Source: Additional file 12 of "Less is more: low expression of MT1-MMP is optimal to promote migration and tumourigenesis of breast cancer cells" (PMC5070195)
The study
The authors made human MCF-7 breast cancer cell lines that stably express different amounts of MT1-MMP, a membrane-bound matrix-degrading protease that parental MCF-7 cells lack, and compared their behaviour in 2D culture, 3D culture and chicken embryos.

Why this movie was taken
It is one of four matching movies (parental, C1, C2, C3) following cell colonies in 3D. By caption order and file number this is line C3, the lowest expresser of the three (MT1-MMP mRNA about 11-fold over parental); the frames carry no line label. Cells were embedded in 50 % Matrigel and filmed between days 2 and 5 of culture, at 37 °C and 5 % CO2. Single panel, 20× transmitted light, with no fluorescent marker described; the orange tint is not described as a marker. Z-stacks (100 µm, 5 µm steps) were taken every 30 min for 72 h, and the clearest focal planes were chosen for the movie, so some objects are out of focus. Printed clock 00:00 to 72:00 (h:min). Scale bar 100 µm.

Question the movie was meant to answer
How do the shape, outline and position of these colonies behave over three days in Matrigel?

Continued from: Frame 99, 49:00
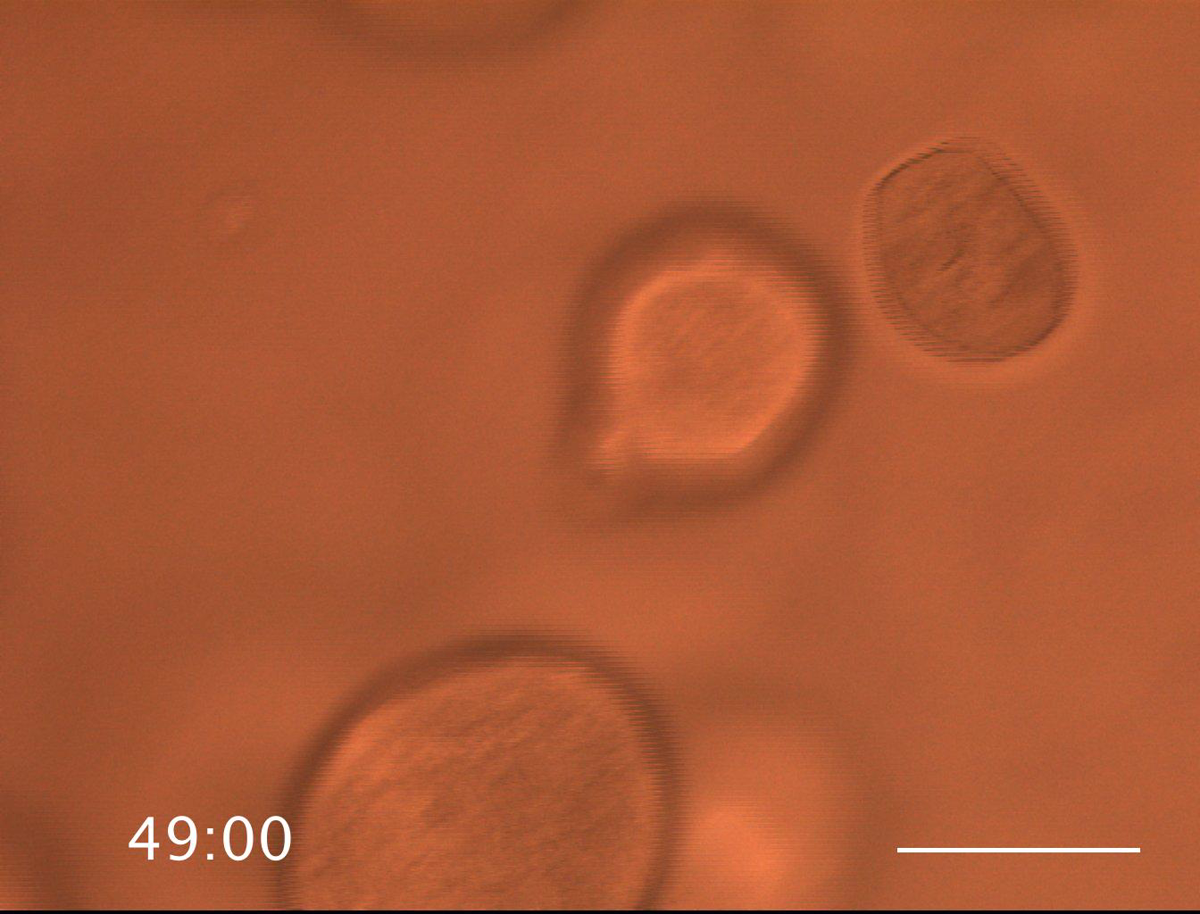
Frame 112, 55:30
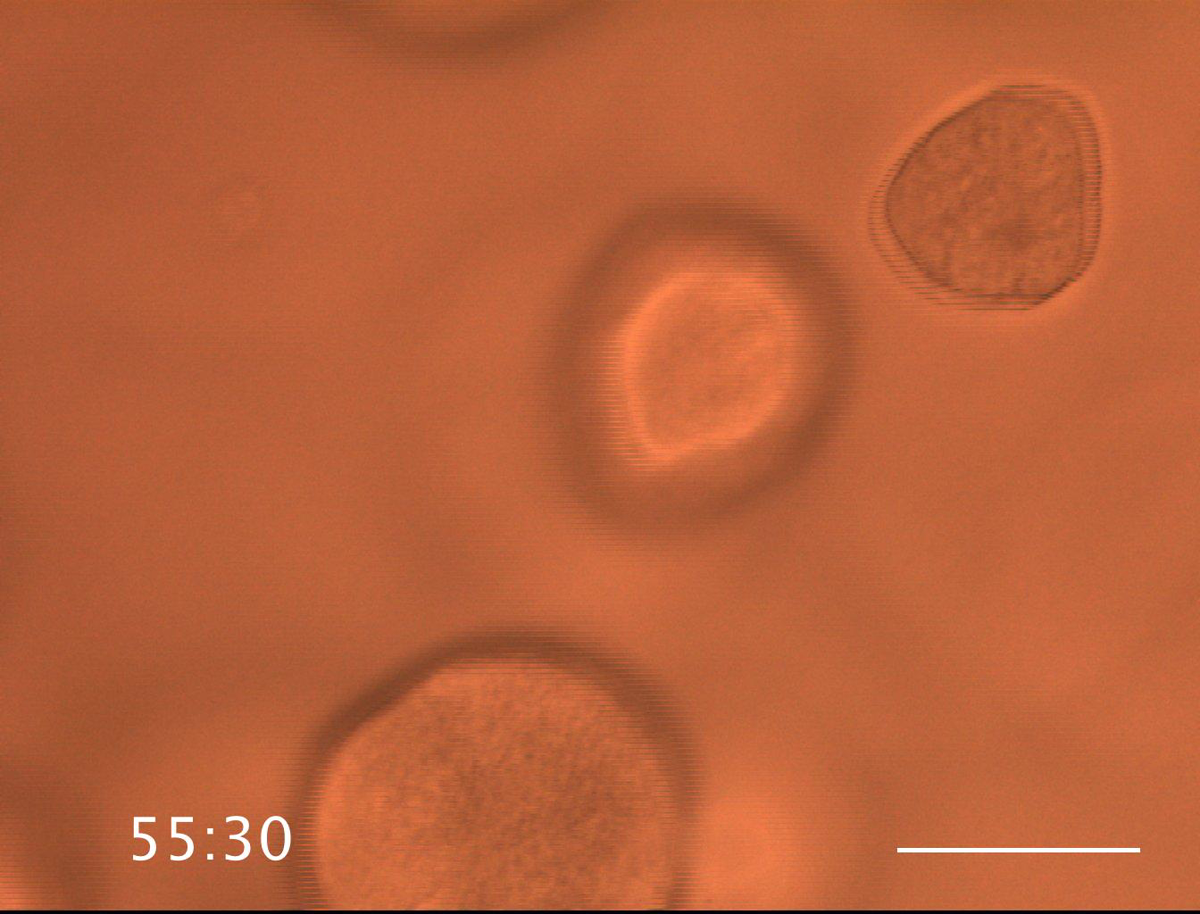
The dark colony moves away from the upper sharp colony, so the merger suggested at 43:30 now looks unlikely. It travels about 20 µm beyond drift, slowly at first, then covers roughly half the distance after 54:30. On the way it changes from an oval to a rounded and then a wedge-like outline, still closed and about 90 µm across. Its cells are probably rearranging while traction or released gel strain moves the whole group.

The upper colony absorbs its nub into a blunt corner by 50:00. The corner persists facing the fused mass, but the colony makes no clear net step. This supports lasting polarity at that pole while showing that protrusion does not always produce movement. Its bright body narrows, yet its outer rim does not, so defocus rather than shrinkage probably explains this.

The fused mass moves only about 4 to 5 µm, little more than the drift of the now defocused debris, so it takes no clear step. It still reshapes: one flank flattens and becomes slightly concave from about 53:30. Local contraction or gel resistance could shape it. No strands or escaping cells appear.

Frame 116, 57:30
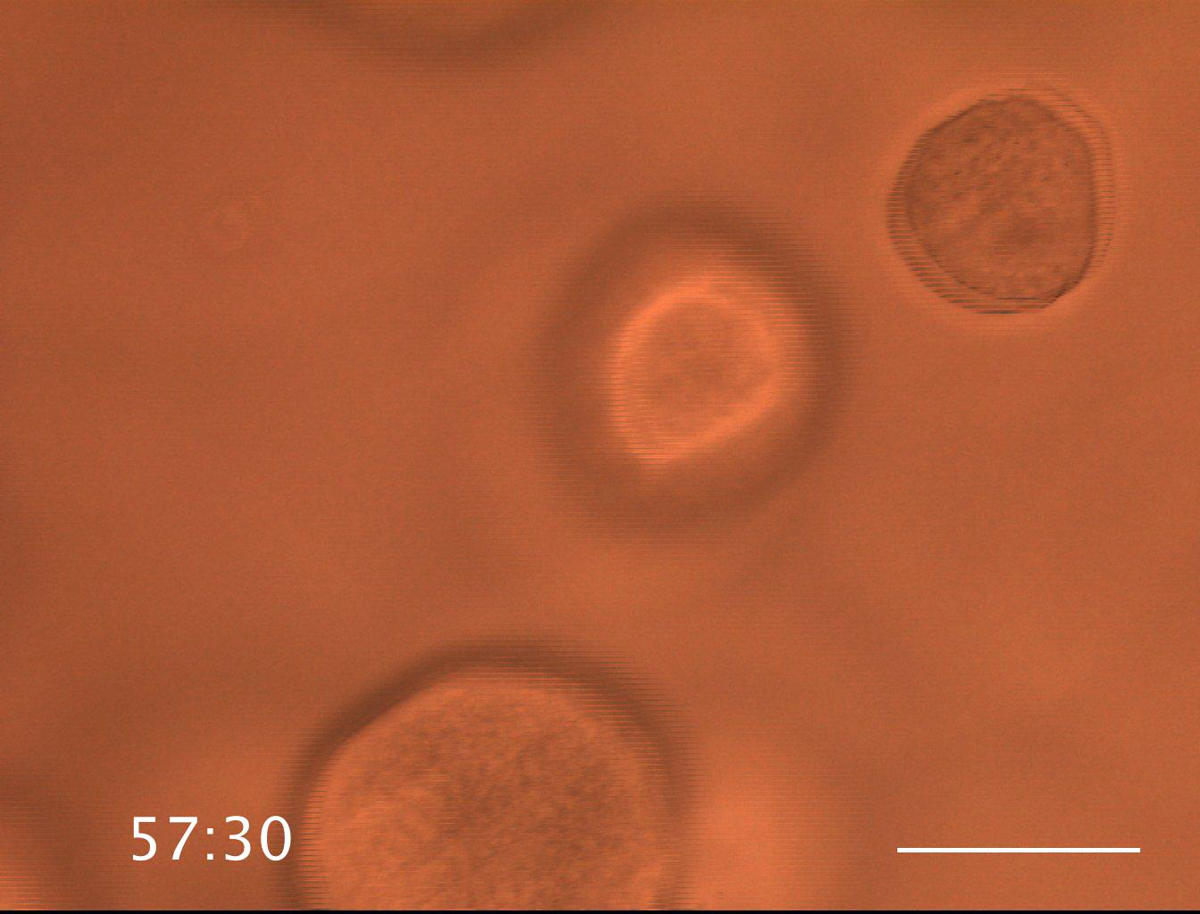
The dark colony completes its move away from the upper sharp colony by drawing in its rear. The tapered end that still pointed back at that neighbour withdraws about 6–8 µm by 57:00, while the far border barely moves, so the wedge rounds into a slightly narrower, closed body. Having the far side lead earlier and the near side follow fits collective traction completed by actomyosin contraction, though recoil as stretched gel lets go would look similar. The gap widens, again arguing against a merger of these two.

The upper colony still takes no step. Its corner facing the fused mass blunts and re-forms while the adjoining flank straightens, and its border movement is little more than the roughly 5 µm drift shown by debris. The pole therefore stays polarized without winning enough grip, or enough contraction behind it, to move the body.

The fused mass holds its place within the same few micrometres. Its flank remains flattened but is less concave, so tension there may be easing. No strands or single cells emerge.

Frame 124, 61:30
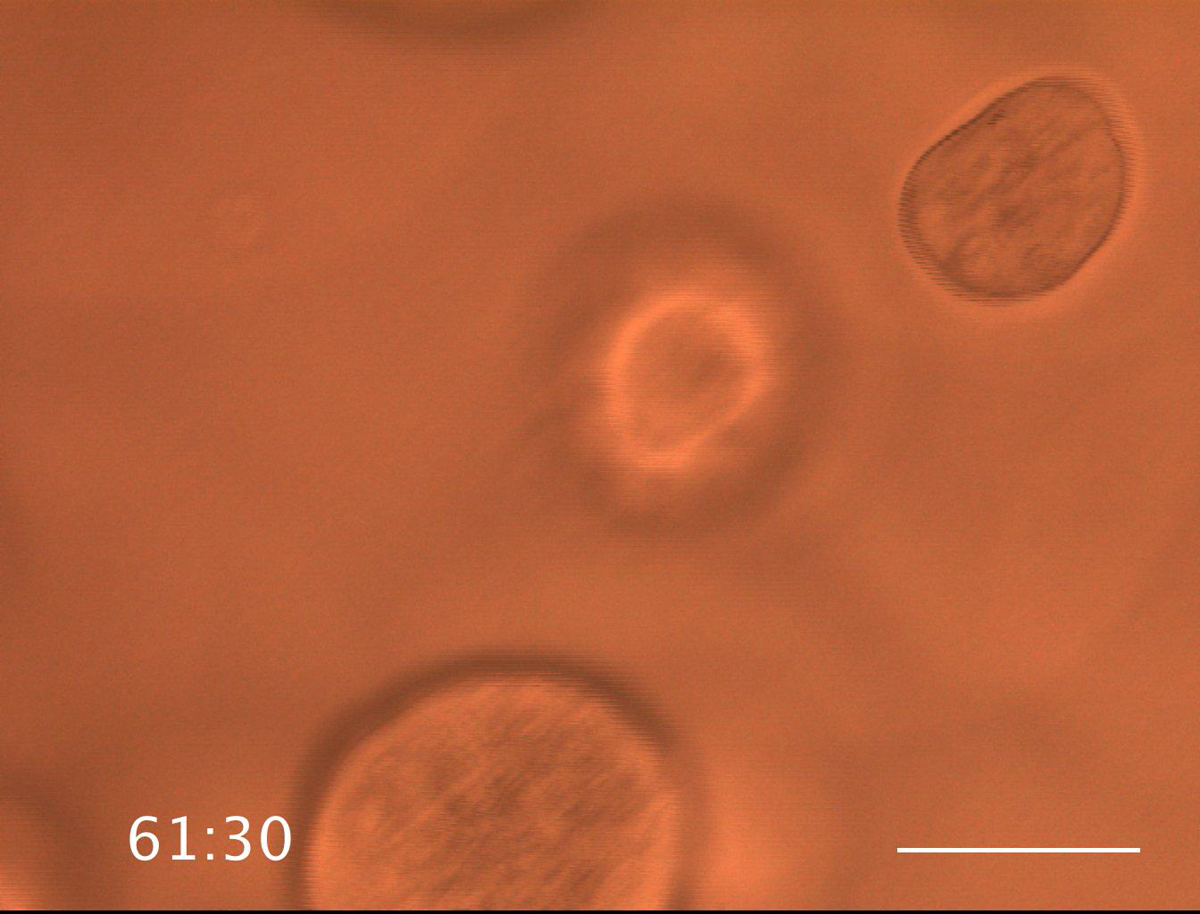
The dark colony keeps reshaping from within, showing that its cells stay active after its main move. By 59:00 it has a corner pointing away from the upper colony, which rounds off by 59:30. A shallow notch then opens on one flank by 60:00 and becomes a concavity at 61:00, before straightening by 61:30. The result is a longer, narrower closed oval. Uneven actomyosin tension and cells sliding past one another while keeping their junctions probably explain this. Rounded profiles now visible inside could be cells, nuclei or vacuoles brought into focus. The body shifts only about 5 µm beyond drift.

The upper colony's border opposite the fused mass draws in by roughly 7–10 µm, mostly after 59:30, while its blunt pole persists. Rear contraction could explain this, but increasing defocus also narrows the bright body, so a collective step is unproven. Faint streaks near that pole might be strained gel or an out-of-focus protrusion.

The fused mass stays in place and its flattened flank rounds, supporting easing tension there. No cell visibly escapes.

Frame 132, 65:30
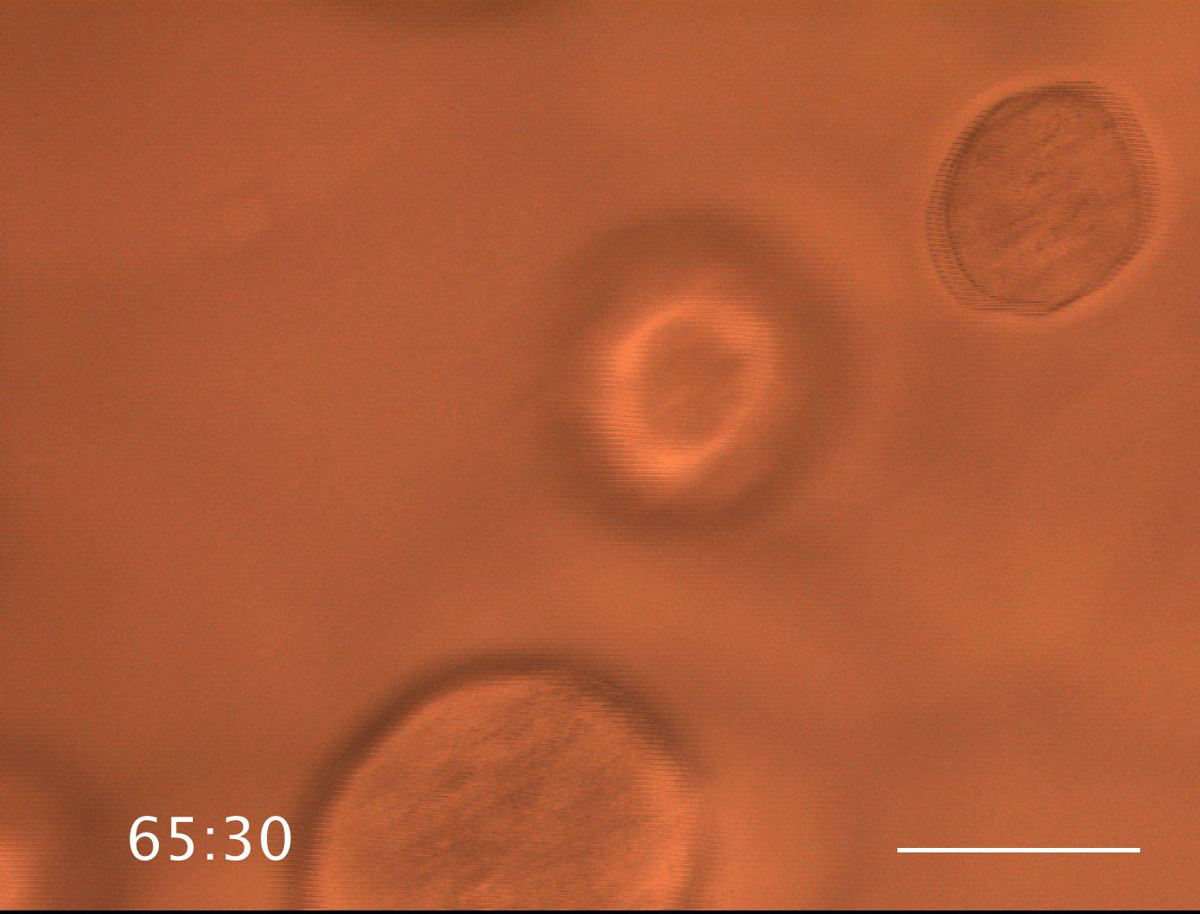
The dark colony is rounding up by drawing in its tapered end, much as it did around 57:00. Between 62:00 and 63:00 the end pointing back toward the upper colony retracts about 8 µm while the opposite border hardly advances. The flat flank left by the earlier concavity fills out, and a small dark inclusion at its edge now lies just inside the border. By 63:30 the oblique oval is a shorter, more upright one. The flank changing shape argues against simple rigid rotation; cortical actomyosin tension and cells shifting past one another probably explain it. The whole colony later edges away from the upper colony, but this barely exceeds the roughly 4 µm drift.

The upper colony stays in place. Its pole bears a faint point at 63:00 to 64:00 that has largely smoothed by 65:00, so any protrusion there was brief, and heavy defocus leaves even that uncertain. The fused mass holds a smooth dome, moving little beyond drift. No strand or escaping cell is visible.

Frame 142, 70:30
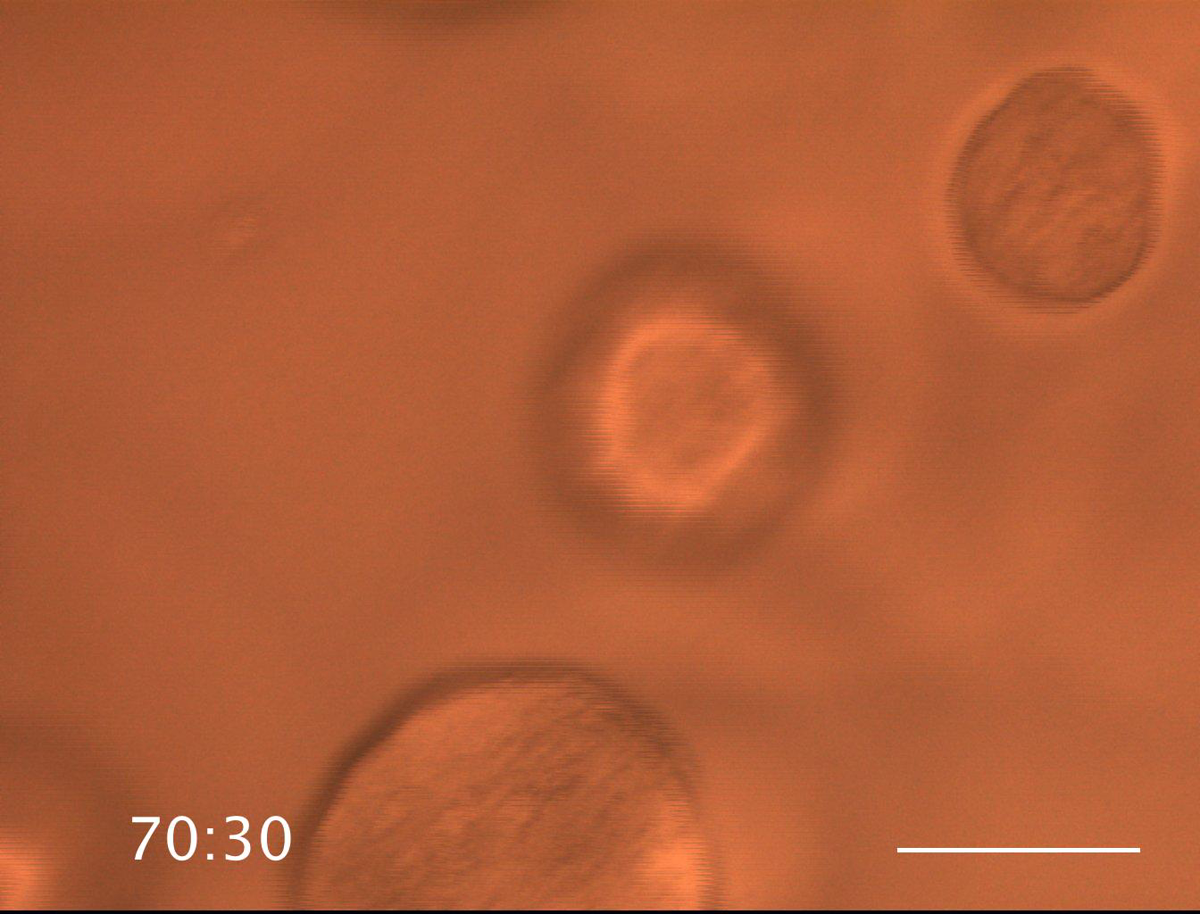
The dark colony makes another small, cohesive move away from the upper colony. Its border facing that neighbour draws in by about 7 µm, mostly after 67:00, while the far side barely advances, and a blunt pole extends at one end. By 70:30 the flank beside the pole has flattened and the body is narrower but slightly longer. With debris moving about 5 µm the opposite way, the net shift is roughly 10 µm. Rear actomyosin contraction with integrin grip elsewhere is probable, though recoil of strained gel remains possible.

The upper colony changes from an oblique oval to a rounder, angular body. Small corners come and go on different sides, which weakens my earlier idea of one persistent front. It moves about 10 µm toward the fused mass, mostly after 69:00, but half of that is drift and defocus blurs its borders, so a true step is unproven.

The fused mass follows drift; one shoulder flattens slightly. Five days into culture, no strand or escaping cell is visible.

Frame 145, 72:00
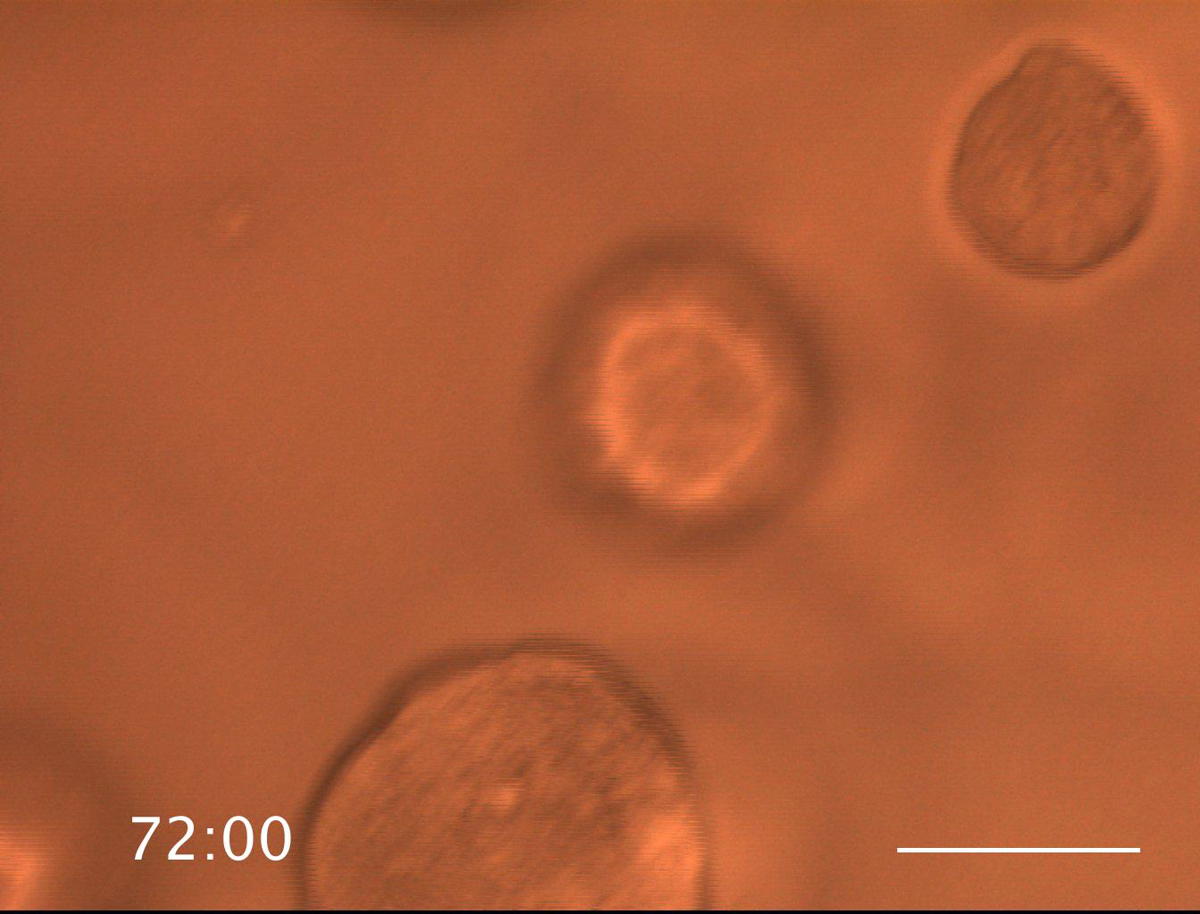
Two colonies are still reshaping as joined sheets of cells when the movie ends. The dark colony shifts about 10 µm, roughly 6 to 7 µm beyond drift. Its blunt pole narrows by 71:30, and a shallow notch marks the shoulder by 72:00, while the opposite border draws in by a similar amount. That fits integrin grip at the pole with actomyosin contraction behind, though gel recoil remains possible. The fused mass also advances about 5 µm beyond drift toward the upper colony. Its flattened shoulder becomes slightly concave beside a low blunt bulge, so tension along its border is uneven. The upper colony mostly follows drift and rounds up; its small edge irregularities are too defocused to call protrusions.

Over three days these colonies changed outline, moved as groups and merged at least twice, without visible strands or convincing single-cell escape. Junctional cohesion thus outlasted repeated bulging. In the matching parental movie colonies also stay cohesive, and some blurred ones appear to join, so cohesion and merging do not by themselves point to MT1-MMP.

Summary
These MCF-7 colonies stay cohesive in Matrigel, probably because E-cadherin junctions and cortical actomyosin tension hold the cells together, while integrin grip lets them pull on the gel. At 00:00 the large colonies are smooth and round. From about 05:00 they change outline and move as groups. The upper colony pushes out a bulge that is nearly pinched off at 19:30, takes it back by 21:00 and then shifts that way; a later bulge, absorbed by 34:00, precedes another shift. Three colonies become one: the small cluster joins its pale round neighbour between about 14:00 and 21:30, and from 19:00 to 23:30 this merged cluster meets the lower large colony, forming one rounded mass by 29:30. A further merger at 38:30 to 39:00 is likely but cropped. The dark colony approaches the upper colony by 43:30, then withdraws between 49:00 and 57:30 without fusing. Reshaping continues to 72:00. I saw no invasive strands and no convincing single-cell escape; one early necked lobe may have been a dying cell or bleb.

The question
The movie answers the descriptive question. Shape and outline are dynamic: smooth discs (00:00) become angular or wedge-like (23:30, 38:00, 55:30), with rounded, mostly reversible bulges, yet borders stay closed. Position also changes: the upper colony ends roughly 90 µm from its start after allowing for debris drift, mostly by 38:00. Joining makes fewer, larger bodies (14:00 to 29:30). Defocus and cropping limit measurement of growth, small protrusions and depth, and gel deformation could contribute to movement.

The matching movies limit what MT1-MMP can be credited with. Parental colonies also stay cohesive and some blurred ones appear to join; its sharp colonies move about 25 to 55 µm without drift correction, against about 110 µm for the upper colony here on the same basis, and become lumpy after about 40 h. Colonies in one of the higher-expressing lines (probably C2) also fuse into a large smooth mass. More movement in this line is therefore possible, but one field per line cannot establish it, and the identity as C3 is inferred.

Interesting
1. Colonies coalesce and then round up like viscous droplets, which enlarges them without division. I am fairly sure of the three-colony fusion and less sure of the cropped one. In another Matrigel study MCF-7 was listed as non-coalescing, and a β1-integrin antibody blocked coalescence of a tumorigenic line [PMC4366230], so the apparent joining of parental colonies here is worth checking. Mixing differently labelled colonies, confocal E-cadherin imaging, and blocking E-cadherin or β1-integrin would test it.

2. Rounded bulges sometimes precede movement of the whole colony (19:00 to 23:30, 29:30 to 34:00, 43:30 to 48:00), while others simply retract. They may be collective leading fronts that succeed only with enough grip. My confidence is moderate to low. Labelled actin and myosin, blebbistatin and integrin-blocking antibodies could separate protrusion, adhesion and contraction.

3. The upper colony moves toward the joining colonies, quickly at first and more slowly after about 38:00, whereas the dark colony's approach reverses. Shared gel strain might guide colonies, but this is speculative with so few colonies. Beads in the Matrigel, laser cuts between neighbours and MT1-MMP inhibition would test mechanical guidance and the protease's part in it.

